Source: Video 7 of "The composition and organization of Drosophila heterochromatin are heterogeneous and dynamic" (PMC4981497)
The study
The authors look for proteins that bind or regulate Heterochromatin Protein 1a (HP1a), using HP1a purification with mass spectrometry and a genome-wide RNAi screen in cultured Drosophila cells. They then tag chosen proteins and image where they sit relative to heterochromatin, the repeat-rich part of the genome marked by HP1a.

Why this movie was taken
It is one of a set of time-lapse movies of individual tagged heterochromatin proteins. Drosophila S2 cells express GFP-tagged XNP (also called XNP/ATRX; green) and mCherry-tagged HP1a (red, marks the heterochromatin domain). No drug or RNAi treatment is mentioned. Top left: green channel (W=523). Top right: red channel (W=594). Bottom right: merge. Bottom left: empty apart from the scale bar, 5 µm. There are 49 frames over 12 h by the printed clock, so about 15 min apart. There is no separate cell-cycle marker; a division seen in the movie is used to tell G2 (before) from G1 (after).

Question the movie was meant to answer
Where is XNP relative to the HP1a domain, and does its distribution change or stay the same through the cell cycle?

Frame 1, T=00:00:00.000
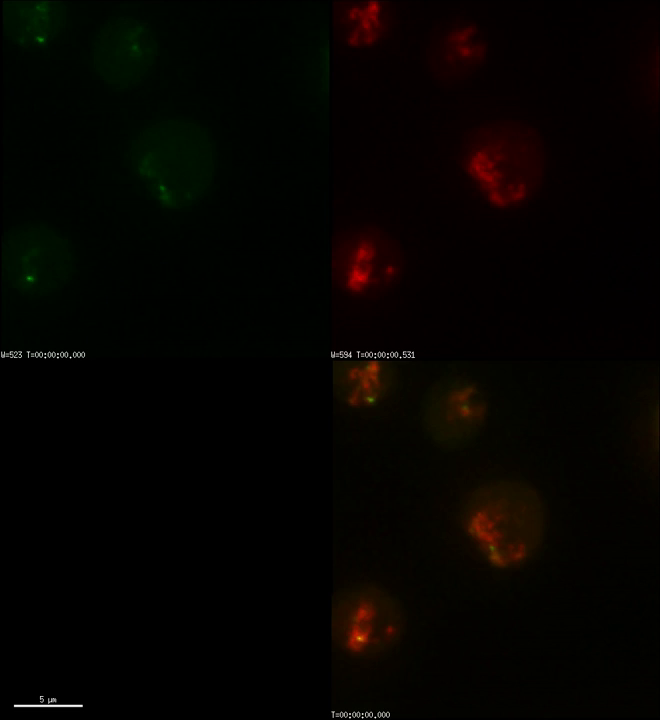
These are interphase nuclei of cultured Drosophila S2 cells, each gathering its repeat-rich pericentromeric DNA into a heterochromatin domain. From other work, HP1a binds H3K9-methylated nucleosomes through its chromodomain, dimerises, and recruits partners that help keep repeats silent and compact. XNP, the fly ATRX homologue, is a SNF2-family ATPase that remodels nucleosomes; it can associate with HP1a and has been linked to histone H3.3 deposition and to a particular satellite block. The experiment asks whether XNP fills the HP1a domain or occupies part of it, and whether that pattern survives division.

At the start, HP1a forms a lumpy, lobed domain on one side of the central nucleus, with a weak pool in the remaining nucleoplasm. XNP is much more selective: most of the domain carries only faint XNP, while one or a few small bright foci lie within it or at its edge, and a diffuse pool spreads through the nucleus. The upper-left nucleus has its brightest focus at the domain margin, the lower-left one inside it. XNP therefore probably recognises particular sequences or chromatin states beyond HP1a itself. No nucleus shows condensed mitotic chromosomes. The central nucleus, about 6 µm across, is the largest and could be in G2, but only a later division can establish that.

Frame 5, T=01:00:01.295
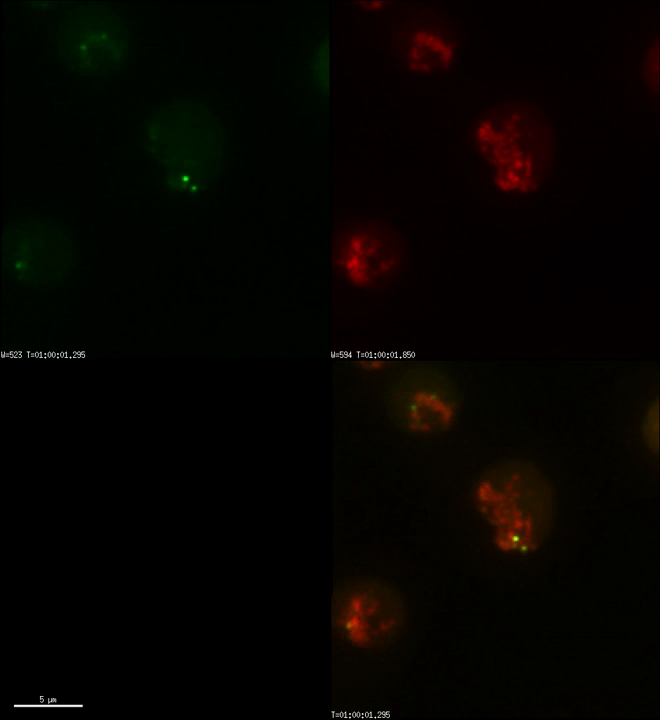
XNP stays attached to a few fixed sites while the HP1a domain around them keeps changing shape. In the central nucleus two compact XNP foci, one brighter, are clear by 15 min, when they lie 1.5 µm apart. From 30 min to 1 h they are about 1 µm apart, still at the same end of the domain. Over the same hour HP1a goes from a lobed mass to an open meshwork and then an elongated cluster. Individual XNP molecules may still exchange; what persists is the binding site, perhaps a satellite block on each of two chromosomes.

The foci looked weaker at the start, but that may be focus rather than recruitment: the upper nucleus drifted out of focus and returned with two XNP foci on an HP1a ring, possibly wrapped around the nucleolus. The lower-left focus, inside the domain at the start, now lies at its edge, so my earlier inside-versus-margin contrast probably reflected viewing angle. No nucleus has entered mitosis.

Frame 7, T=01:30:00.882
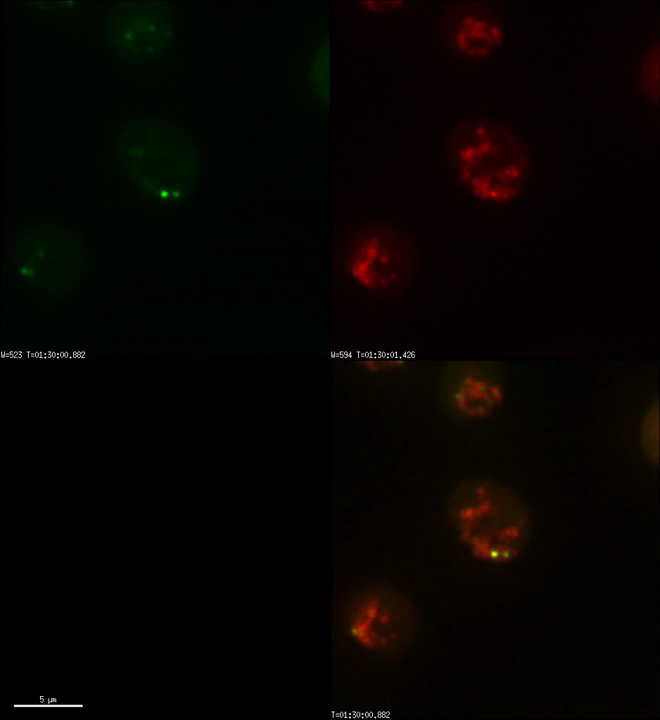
The central nucleus's heterochromatin keeps rearranging while its two strong XNP sites travel together. HP1a goes from an elongated cluster to two loosely joined groups by 1 h 15 min, then to an open arc around an HP1a-poor space. That space could be the nucleolus, since the fly's rDNA lies within heterochromatin, but there is no nucleolar marker, and rotation of the nucleus could also turn a cluster seen edge-on into an arc.

The XNP pair swings to a new angle but stays just under 1 µm apart, still unequal in brightness and at the same end of the domain. This suggests both sites ride on one connected piece of chromatin or share an anchor, perhaps at the nuclear edge, so they need not be on two chromosomes as I guessed.

The upper nucleus now shows three or four weak XNP foci around its HP1a ring, so my count of two was probably limited by focal plane. XNP remains selective within HP1a chromatin, and no nucleus has entered mitosis.

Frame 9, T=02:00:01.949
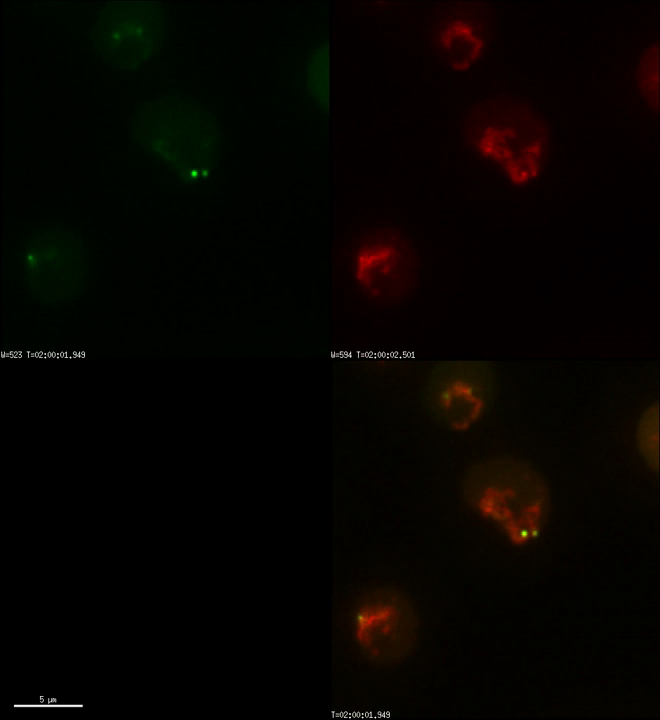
XNP's strong sites remain tied to heterochromatin that is both moving with the nucleus and changing shape. In the lower-left nucleus the XNP focus and the HP1a bar running from it swing the same way round the nucleus, which points to whole-nucleus rotation.

In the central nucleus the HP1a arc becomes two lobes joined by a narrow bridge, then a compact V on one side. Tilting may explain part of this. The XNP pair closes to roughly half a micron at 1 h 45 min and reopens to about 0.8 µm, so its spacing is less constant than I said. Either the pair tilted in depth or flexible chromatin links the sites. Fainter XNP also follows the HP1a strand toward the other lobe, so binding seems graded, with two strongly enriched sites.

The upper nucleus now shows HP1a as a clear ring with two evident XNP foci on it, which fits a nucleolus inside but doesn't prove it. All nuclei remain in interphase.

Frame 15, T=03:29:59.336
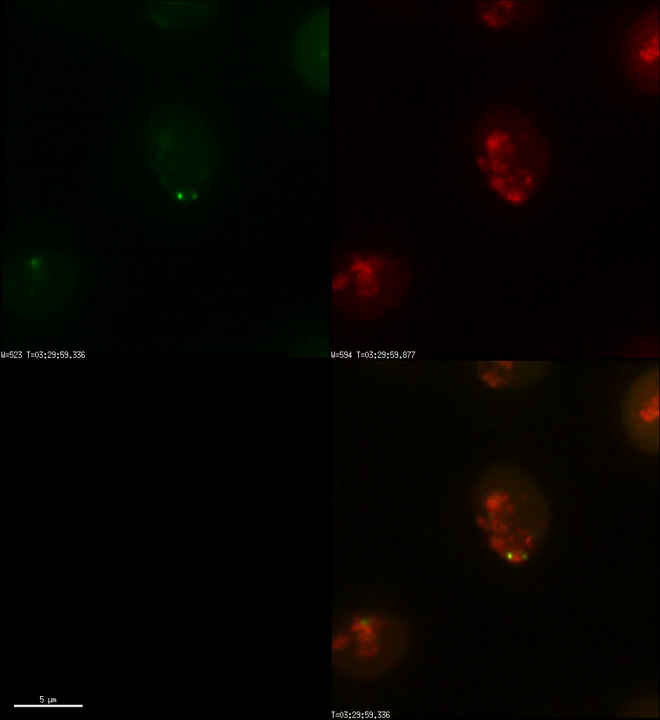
XNP's strong sites persist while the central nucleus turns and its heterochromatin is remodelled. Both foci vanish at 2 h 15 min, but much of the HP1a domain fades too and the pair is back 15 minutes later, so the sites probably left the focal plane rather than losing XNP. The weaker focus then fades at 3 h and 3 h 15 min and returns by 3 h 30 min, again most simply by depth.

At 2 h 45 min the pair sits midway along the domain, between its two lobes, so my "same end of the domain" partly reflected viewing angle. The foci are now about 1 µm apart at the nuclear margin, still unequal.

HP1a has gone from two joined lobes to a string of separate clumps in a more oval nucleus. This could be loosening contacts between chromocentres or early condensation, but HP1a still marks an interphase-like domain and no chromosomes are resolved. The lower-left nucleus keeps one XNP focus at its HP1a edge.

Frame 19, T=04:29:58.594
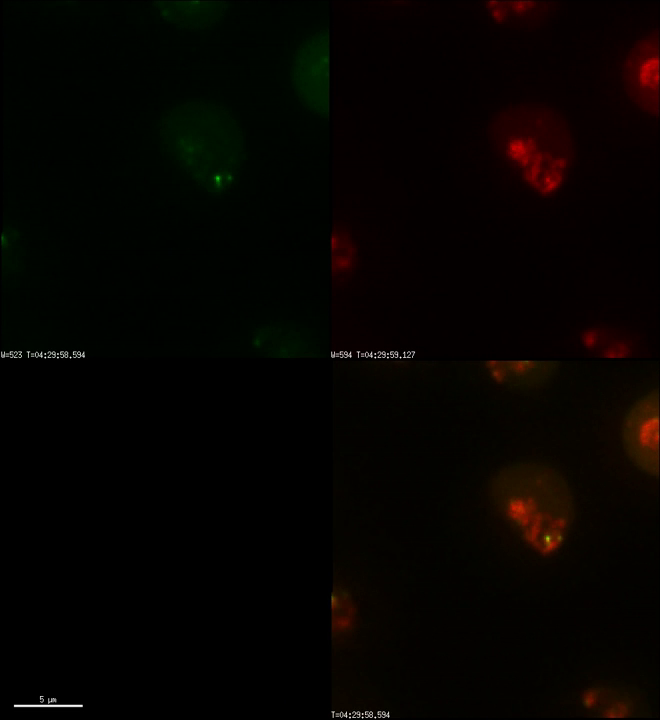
The central nucleus is still in interphase, and its heterochromatin keeps changing its apparent arrangement without condensing. The HP1a clumps form an open hook by 4 h, then gather into a shorter cluster at 4 h 15 min and an elongated band at 4 h 30 min. That reversal weakens my suggestion of early condensation. Shifting contacts between chromocentres, combined with rotation of the nucleus, probably explain it better.

XNP stays concentrated at the same two unequal sites, roughly 1 µm apart. By 4 h 15 min the brighter focus lies beside a small HP1a-poor gap inside the domain, whereas at 4 h both sites sat on its outer rim. A fixed anchor at the nuclear edge, which I proposed, is therefore less likely, although tilting could also make a peripheral site look internal. The brighter focus now looks elongated, but a single frame can't show whether it is splitting.

Fainter XNP puncta overlap the opposite HP1a lobe, again suggesting graded binding. A nucleus newly in view also has a discrete XNP focus by an HP1a clump.

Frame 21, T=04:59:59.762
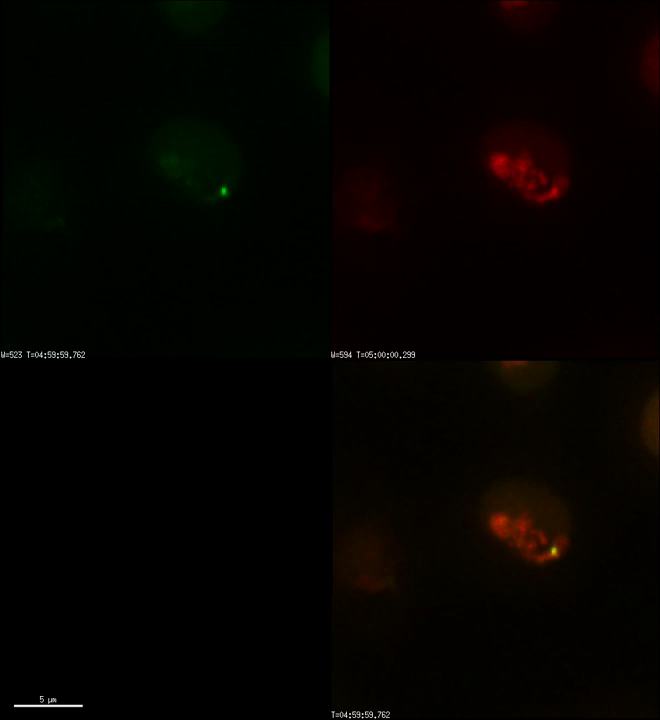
The central nucleus's two strong XNP sites draw together in projection, while its heterochromatin stays in an interphase arrangement. Their spacing falls from about 0.9 µm to 0.7 µm at 4 h 45 min, and by 5 h only one compact, bright focus is visible. The stepwise approach suggests that the sites now touch or lie one above the other, although the weaker one could simply have left the focal plane. The pair has closed and reopened before, so I would not call this fusion. If contact is real, flexible chromatin may let two related repeat blocks cluster, perhaps homologous loci, since homologues pair in Drosophila somatic cells.

HP1a has spread into a longer band ending in a curved arm around an HP1a-poor gap, and the XNP focus sits on that arm. The focus is compact again, so its earlier elongation gives no support to splitting. Faint XNP persists over the opposite lobe, and there is no sign of mitotic condensation.

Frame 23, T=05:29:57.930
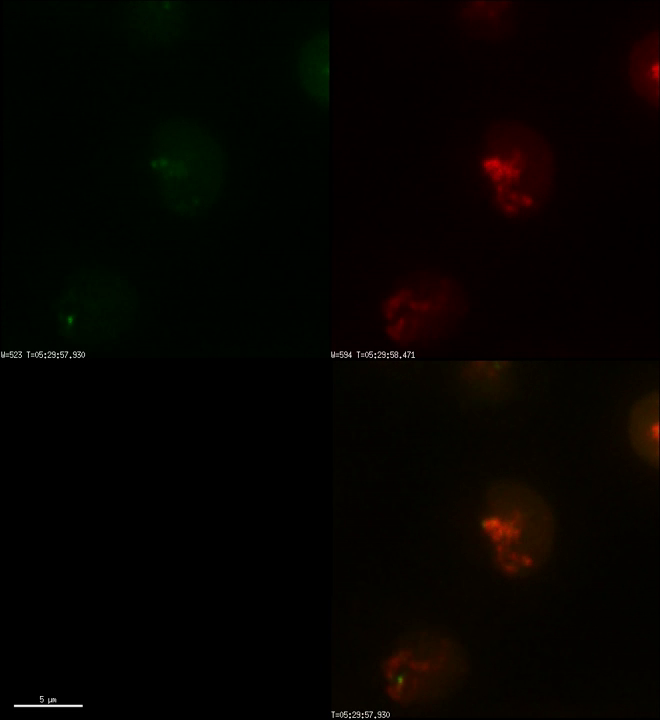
The central nucleus's two XNP sites separate again, so their meeting at 5 h was overlap, brief contact or a focus effect, not lasting fusion. At 5 h 15 min a bright focus and a weaker partner lie about 0.6 to 0.7 µm apart on the HP1a arm. By 5 h 30 min neither is visible there and only faint XNP puncta remain. The arm itself has been replaced by a short hook of HP1a, so tilting probably carried the sites out of focus, though this frame alone cannot exclude release of XNP.

The opposite HP1a lobe, which held only hazy XNP, now resolves into two or three modest puncta, one at the domain's outer tip. That supports several XNP sites of differing strength, unless the nucleus has turned enough to bring the original pair there. In a nucleus newly in view below, HP1a forms a horseshoe with one bright XNP focus in its hollow. Nothing here has entered mitosis.

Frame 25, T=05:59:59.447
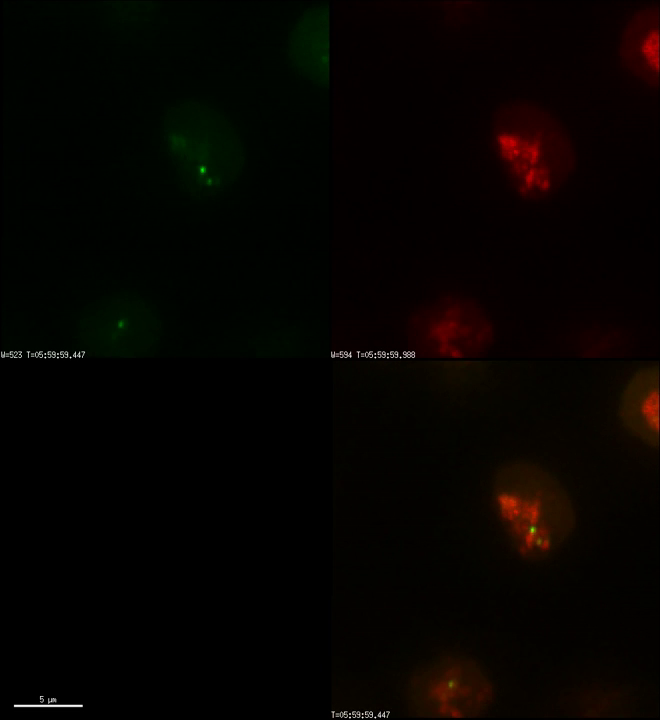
XNP probably never left its two main sites in the central nucleus. By 5 h 45 min both foci are back in the same HP1a lobe and still unequal in brightness, so their absence at 5 h 30 min was most likely a shift out of the focal plane, not release. The opposite lobe still holds its own broader, fainter XNP while the pair is visible, which argues against my alternative that rotation had carried the pair there. Strong sites and weak binding therefore coexist in one HP1a domain.

The pair stays about 0.9 µm apart at 5 h 45 min and 6 h. HP1a around it goes from a small loop to a more continuous, elongated cluster, and the brighter site now sits near the junction between lobes. Local chromatin motion and tilting probably both contribute.

In the lower nucleus one XNP focus persists as the horseshoe of HP1a becomes a diagonal band, then a blurred mass. No nucleus shows mitotic condensation.

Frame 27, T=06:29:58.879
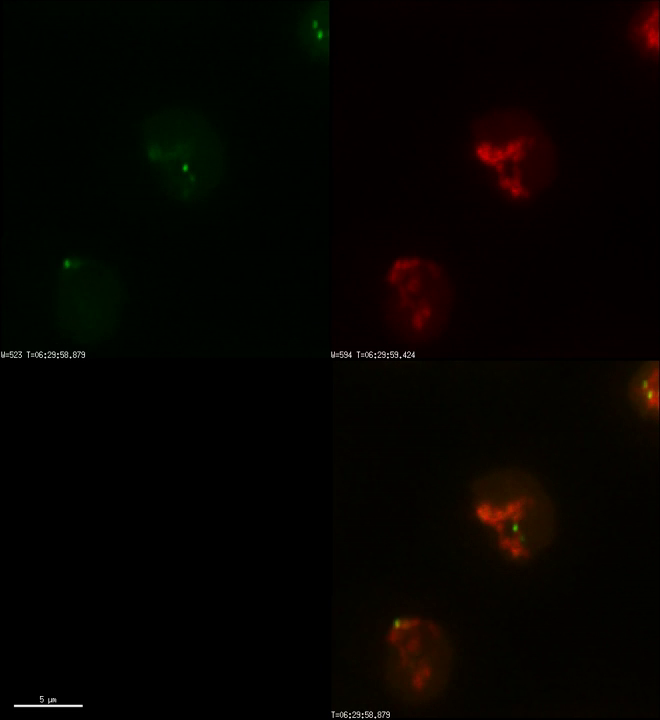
XNP's two strong sites in the central nucleus can sit where HP1a is sparse, so binding there doesn't simply scale with local HP1a. At 6 h 15 min the unequal pair overlaps the HP1a lobe, about 0.8 µm apart. By 6 h 30 min they are about 0.9 µm apart; the brighter focus lies on a thin, weak HP1a strand beside a small gap, with less than half the HP1a of the main lobe, and the weaker focus sits where HP1a is fainter still. HP1a has changed from a branched cluster to two lobes joined by narrow strands. XNP may recognise a repeat or nucleosome state that HP1a marks only lightly, though a gap above or below the focal plane could mislead. Broad, faint XNP still covers the opposite lobe.

In the lower nucleus, the XNP focus goes from the interior to the nuclear edge, with a faint tail along peripheral HP1a; rotation probably explains this. A different neighbour, only partly in view, now shows two foci about 0.9 µm apart, so paired sites are not unique to the central cell. All these nuclei still look interphase.

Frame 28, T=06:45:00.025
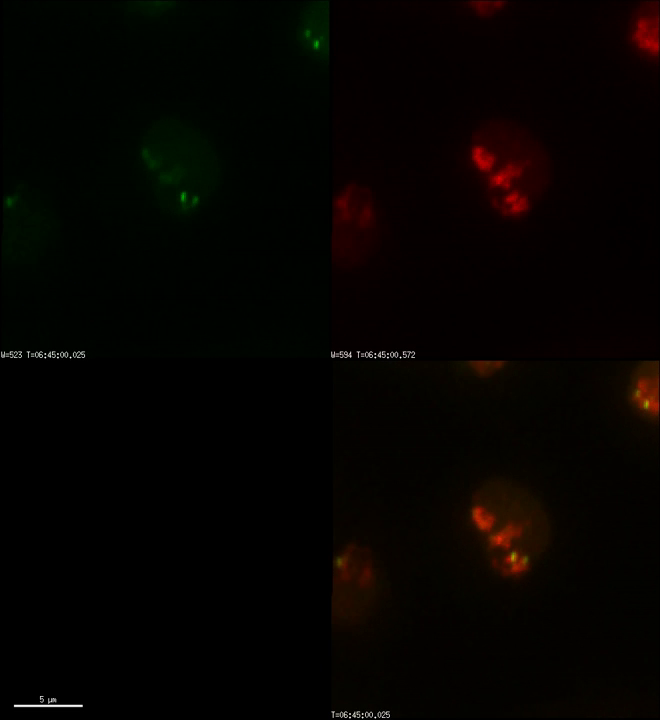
XNP's two strong sites return to an HP1a-rich part of the central nucleus, so the sparse setting I stressed at 6 h 30 min was at least partly a matter of chromatin position or viewing angle. The unequal pair, still about 0.9 µm apart, now overlaps the clump at one end of the domain, and HP1a has gone from two lobes joined by strands to three clumps in a row with weak links. Contacts between chromocentres have probably shifted, although bridges outside the focal plane could still connect them.

The other two clumps carry only faint XNP, a streak along the end clump and haze over the middle one. Clumps with similar HP1a signal thus bind XNP very differently, which supports recognition of something beyond HP1a. The partly visible neighbour keeps its own pair, about 1 µm apart. The lower nucleus, if it is the same one displaced, keeps its focus near the HP1a edge. The central nucleus's rounded diffuse pool and clumped HP1a still look interphase.

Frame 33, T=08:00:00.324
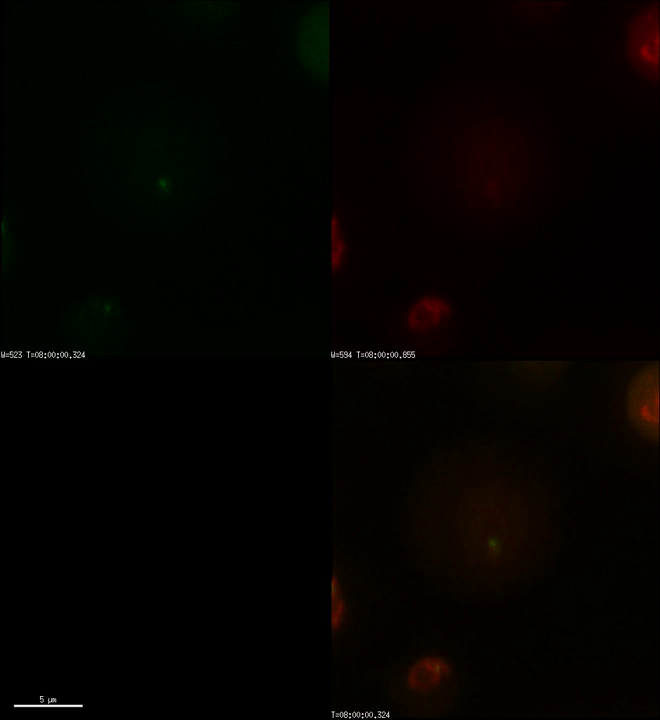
The central cell has entered mitosis: HP1a has come off most of its heterochromatin and much XNP has dispersed with it, but XNP holds onto at least one site. Through 7 h 45 min the nucleus kept its interphase HP1a clumps, and the XNP pair merged at 7 h 15 min, then reopened to 1.3 µm. Fifteen minutes later the clumps are gone, and so is the weak XNP that covered them. Dilute HP1a and XNP fill a round area 11 to 12 µm across, far wider than the nucleus, so the nuclear barrier has probably become permeable. HP1a stays somewhat denser over the central 5 to 6 µm, perhaps around the chromosomes or spindle. A neighbour keeps a sharp HP1a ring, and focus loss alone would not explain this spread.

In other work, Aurora B phosphorylates H3S10 and ejects HP1 from methylated H3K9 (PMC7349378). The remaining XNP focus has about a third of the stronger focus's earlier signal, through release, focus or both. It has a short tail and sits over a faint HP1a remnant, so retention there probably doesn't need abundant HP1a. The second site may be that tail, out of plane or released. The preceding hours were therefore probably G2, as I suspected at the start, pending visible daughters.

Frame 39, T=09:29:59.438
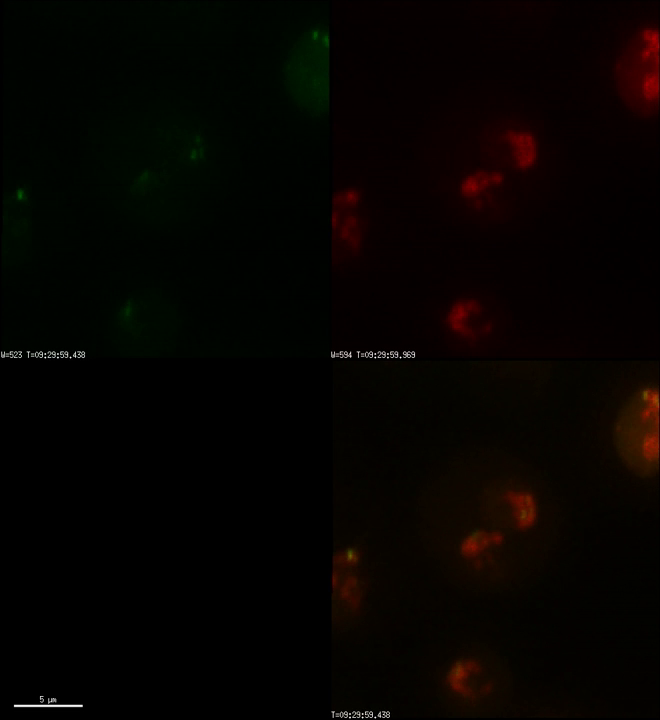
The central cell has finished nuclear division, and both chromosome sets inherited XNP sites, but cytokinesis appears to have failed. At 8 h 15 min, with HP1a dispersed, two XNP foci lie 3 µm apart, farther than the pair ever was before mitosis, so release of the second site is unlikely and two separate loci are probable. By 8 h 30 min two chromosome sets lie about 12 µm apart in a two-lobed cell, each with a pair of XNP foci 1.3 to 1.4 µm apart and weak, returning HP1a. This fits late anaphase or telophase, when Repo-man/PP1 removes H3S10 phosphorylation in other work (PMC7349378). Peak HP1a then roughly doubles by 9 h 30 min as compact G1 domains form, confirming the hours just before mitosis as G2. XNP again marks only parts of each domain: several small puncta in one and a weaker patch in the other.

At 8 h 45 min and 9 h one lobe holds only dilute HP1a and XNP, its chromosome set having moved to the junction and then into the other lobe, about 4 µm from its sister. By 9 h 15 min the lobes have become one round pool, nearly as wide as the mitotic cell. The furrow probably regressed, leaving a binucleate cell; without a membrane marker, closely overlapping daughters remain a less likely alternative.

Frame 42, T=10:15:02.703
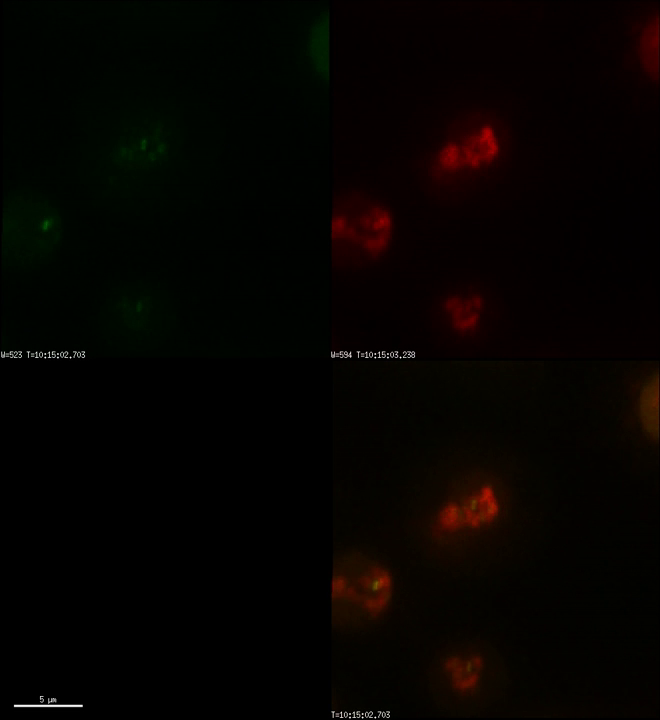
The two new G1 chromosome sets keep moving together while XNP stays in a restricted, punctate pattern. Their HP1a domains go from about 4 µm apart to 2.5 µm, in fairly even steps, and now abut. At 9 h 45 min and 10 h each set already sits in its own rounded pool of diffuse HP1a, and both pools lie within one larger, dimmer outline about 10 µm across. That fits a binucleate cell whose two nuclei are re-importing HP1a and pressing together, better than daughters overlapping in depth.

In the upper set, HP1a changes from a crescent to a lobed ring around a small HP1a-poor gap, possibly a re-forming nucleolus. XNP's brightest focus lies at that gap, with weaker puncta around it. The other set, which I described as holding a weaker patch, now shows a few faint puncta, so its XNP also binds discrete sites. XNP looks dimmer and more scattered than in the G2 pair. Division of the protein between two sets or focus could contribute; bleaching is unlikely, because the left neighbour's focus has held its brightness since 8 h 15 min.

That neighbour keeps one strong XNP focus beside HP1a.

